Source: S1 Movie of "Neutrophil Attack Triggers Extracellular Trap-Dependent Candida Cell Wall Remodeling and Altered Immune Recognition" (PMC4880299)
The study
The authors incubate hyphae of the fungus Candida albicans with neutrophils purified from mouse bone marrow, and examine whether and how contact with these immune cells affects the fungal cell wall and its recognition by the immune system.

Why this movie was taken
It is part of the basic description of what happens at the fungal surface when neutrophils are present. Live hyphae of strain SC5314-GFP were biotinylated and coated with streptavidin-Alexa 647 before neutrophils were added in an imaging dish at 37°C. Green is EGFP made in the fungal cytoplasm, used by the authors as a sign of living cells. The far-red channel (appears pink-red here) is the streptavidin label on biotinylated cell wall protein. Grey is DIC (transmitted light); no neutrophil stain is described, so neutrophils would be seen in DIC only. Single panel, 6 frames at one-minute intervals (about 5 min in total), binned 2x2. No clock or scale bar is visible in the frames supplied.

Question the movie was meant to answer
Does the streptavidin label on the hyphae change when neutrophils are present, and if so where and how quickly?

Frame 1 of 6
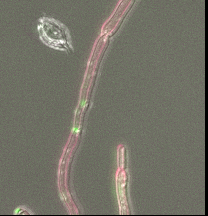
The hyphae of *Candida albicans* are still out of reach of any neutrophil here, so this frame gives the baseline wall. Each hypha is a chain of tubular cells in a wall of chitin and β-glucan, covered by an outer layer of mannoproteins. From other work, that layer hides much of the β-glucan from the receptor Dectin-1. Streptavidin marks wall proteins that were exposed at biotinylation, so wall made later should be unlabelled, and local label loss or clumping would point to a disturbed outer layer.

The label runs as a thin, largely continuous line along both sides of the long hypha, including its constriction, probably a septal junction, and around the end of the shorter hypha. EGFP is concentrated in a few patches of the long hypha and faint elsewhere; large vacuoles, common in older hyphal compartments, could squeeze the cytoplasm this way, so weak signal alone does not prove death.

The unstained, granular cell nearby is most likely a neutrophil. Its elongated, tapered body suggests it is polarised for crawling, but one frame cannot give its direction. A gap separates it from the hypha, and the nearest wall shows no obvious label change. The experiment now asks whether contact alters that wall, and how locally and quickly.

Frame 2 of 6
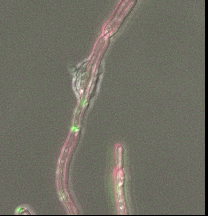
The neutrophil has reached the long hypha and is spreading over it within a minute. It has left its earlier position, over a body length away, and now flanks both sides of one segment, with a small pointed projection on the side it came from, probably its trailing tail. Chemotaxis or chance crawling could explain the encounter. In human neutrophils, the integrin CR3 recognises hyphal β-glucan and the cells wrap around filaments too long to engulf (PMC5027203); actin-driven protrusion probably powers the similar wrapping here.

Beneath the cell, the wall on the approach side has already lost roughly 40% of its streptavidin signal along a stretch about two hyphal widths long, while the opposite wall of the same stretch is hardly changed. The disturbance therefore starts on the side the neutrophil met first. The opposite wall keeps its brightness although the cell flanks it too, and the label above and below is unchanged, so general fading does not explain the gap. The bright spot near the lower edge of contact carries no extra streptavidin signal and is probably a refractile granule, not clumped wall protein. The EGFP patches are little changed, so there is no sign yet of fungal death.

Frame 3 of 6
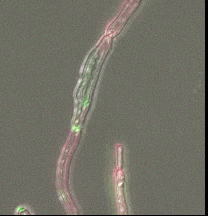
The neutrophil has flattened along the hypha, and the wall beneath it has lost most of its streptavidin signal within a minute. The compact, tailed cell is now a long, ruffled sleeve reaching from just below the upper constriction toward the brightest EGFP patch. The labelled lines fade on both sides where it lies, including the side that was continuous a minute ago, with traces left toward the lower end. The wall beyond and the neighbouring hypha keep their label, which argues against general bleaching and strengthens the earlier hint of local disturbance.

Neutrophil proteases could be cutting wall proteins away, or oxidants trapped in the tight contact could be destroying Alexa 647 while the protein stays. Tilting of the hypha out of focus could also contribute.

The bright EGFP patches persist, so the fungus shows no clear sign of death. The faint diffuse green beneath the neutrophil may be fungal EGFP or neutrophil autofluorescence.

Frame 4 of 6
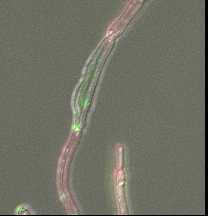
The depleted stretch of wall has grown at both ends as the neutrophil settles along the hypha, from about six to about eight hyphal widths. At the upper end the cell's thin edge reaches the septal constriction, and the approach-side wall just below it has faded to a haze, while a short, crisp stretch survives on the opposite side. At the lower end the gain is larger: wall between the two EGFP patches, which still held label a minute ago with the cell already alongside, has now lost most of it. The neutrophil's lower end has barely moved, so loss there seems to lag its arrival by up to a minute, as expected if secreted enzyme or oxidant needs time to act in the contact.

Label remains just above the constriction and below the bright EGFP patch, which favours contact or very short-range secretion over freely diffusing agents. The hyphal outline is still sharp in DIC where label is missing, so defocus is now a weaker explanation; stripped protein and destroyed dye remain indistinguishable.

The neutrophil's flank is smoother, probably as spreading gives way to firm adhesion. The covered segment has also bent since contact: the constriction has swung by over half a hyphal width while the hypha below the cell stayed put. The neutrophil may be pulling on it, as macrophages do when they fold hyphae (PMC8053999), though passive sway is possible. Both EGFP patches persist, and the brighter one looks larger, so there is no collapse of fungal cytoplasmic signal.

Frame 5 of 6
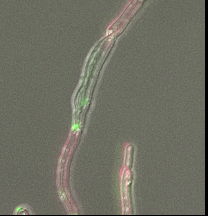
The neutrophil now holds its place on the hypha and redistributes its body rather than gaining ground. Its ends still lie near the septal constriction and the bright EGFP patch, but the flank just below the constriction has filled out from a thin taper into a rounded shoulder. Its cytoplasm and granules are probably moving toward the advanced end, driven by actomyosin, although rolling around the filament could give a similar profile.

The streptavidin-depleted zone has almost stopped lengthening along with the cell, gaining only about half a hyphal width, mostly toward the bright EGFP patch, where wall already under the cell's lower end continues to fade. Label remains just outside both ends, and a dim stretch is left on the far side below the constriction, perhaps where the contact is looser. So little outward spread in a further minute strengthens the case for an effect confined to the contact, whether by protein removal or dye destruction.

The shorter hypha has swung sideways yet keeps its label, so movement alone does not strip it. The EGFP patches persist, with no visible sign of fungal lysis.

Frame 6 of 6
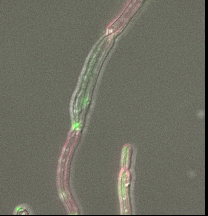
The neutrophil stays clamped to the same segment and shifts its bulk along it, away from the septal constriction. The flank has smoothed, and the fullest part of the cell now lies closer to the bright EGFP patch, a move probably driven by actomyosin contraction. Neither end advances, and the lower limit of the streptavidin-depleted zone holds still. The far-side stretch below the constriction has dimmed further, by roughly a third in this minute, while wall outside the contact lost only a few percent. That wall is therefore probably being altered more slowly, not spared.

The shorter hypha now shows sharp EGFP filling both compartments inside its labelled wall. Its EGFP had lain as a soft halo on both sides of the wall until now, with a similar total, so the hypha has most likely come into focus; this is neither leakage nor new synthesis. It retains cytoplasm and wall label without a neutrophil attached, a useful neighbouring control.

Overall, wall label disappears within a minute or two of contact, only where the neutrophil lies, before any obvious loss of the long hypha's EGFP patches. Protein removal and dye destruction remain unresolved, and β-glucan exposure is not measured here.

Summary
*Candida albicans* hyphae carry an outer coat of mannoproteins, which the streptavidin label marks where they were biotinylated. At 0 min the long hypha is labelled along both sides and a neutrophil (identified by its DIC appearance) lies a short distance away. By 1 min the neutrophil flanks the hypha, and the approach-side wall beneath it has lost roughly 40% of its label while the opposite wall is hardly changed. By 2 min it has spread into a long sleeve, probably through integrin adhesion and actin-driven protrusion, and only a few percent of the label is left under its middle. By 3 min the depleted stretch has grown at both ends, to the septal constriction above and into the wall between the two EGFP patches below. From 3 to 5 min the cell stays in place and shifts its bulk; the depleted zone creeps slightly further, then holds. Wall beyond both ends and the neighbouring hypha stay labelled, with only a slow general fading. The covered segment bends a little after contact. The EGFP patches persist, so no fungal lysis is visible, although EGFP was sparse in this hypha from the start.

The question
Yes: the label changes, and the change is local and fast. Streptavidin signal is lost from the wall where the neutrophil lies, starting on the approach side by 1 min, nearly complete under the cell's middle by 2 min, and extended at both ends by 3 min, to about eight hyphal widths. Contact began between 0 and 1 min, so loss at the first contact took under two minutes. Frames 1 to 4 show this; frames 5 and 6 show that the zone stays confined and does not regain label. The movie answers where and how quickly clearly for this one encounter, within one-minute sampling. It does not show whether protein was removed or the dye destroyed, or whether β-glucan became exposed. In companion movies, GFP-tagged Hwp1 also disappears beneath an attached neutrophil and stays low after the cell moves along, so the cell is not merely hiding the wall. UV-inactivated hyphae lose streptavidin label too, so a living fungus is not required.

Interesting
First, no labelled fragments are detectable inside the neutrophil or around it after the loss. The protein may be dispersed in small pieces, or the fluorophore oxidised in place. Loss of two unrelated fluorophores, Alexa 647 and GFP, makes a dye-specific effect less likely, but oxidants could destroy both. Confidence is low, because binned, single-plane images could miss faint puncta. Re-staining with fresh streptavidin or anti-biotin antibody, with and without protease or NADPH oxidase inhibitors, would separate these.

Second, a labelled stretch on the far side just below the constriction lags behind, still visible at 5 min but fading each minute. Together with the approach side going first, this suggests that the timing follows how long or how tightly each patch of wall has been touched. Confidence is moderate for the lag, low for the cause. A neutrophil membrane dye and fast confocal stacks would map contact against loss.

Third, the neutrophil stops near the septal constriction and the bright EGFP patch. Geometry, wall composition or limited membrane could set these limits, or chance: this is one cell. Many tracked encounters, with septa stained by calcofluor white, would show whether endpoints favour septa.

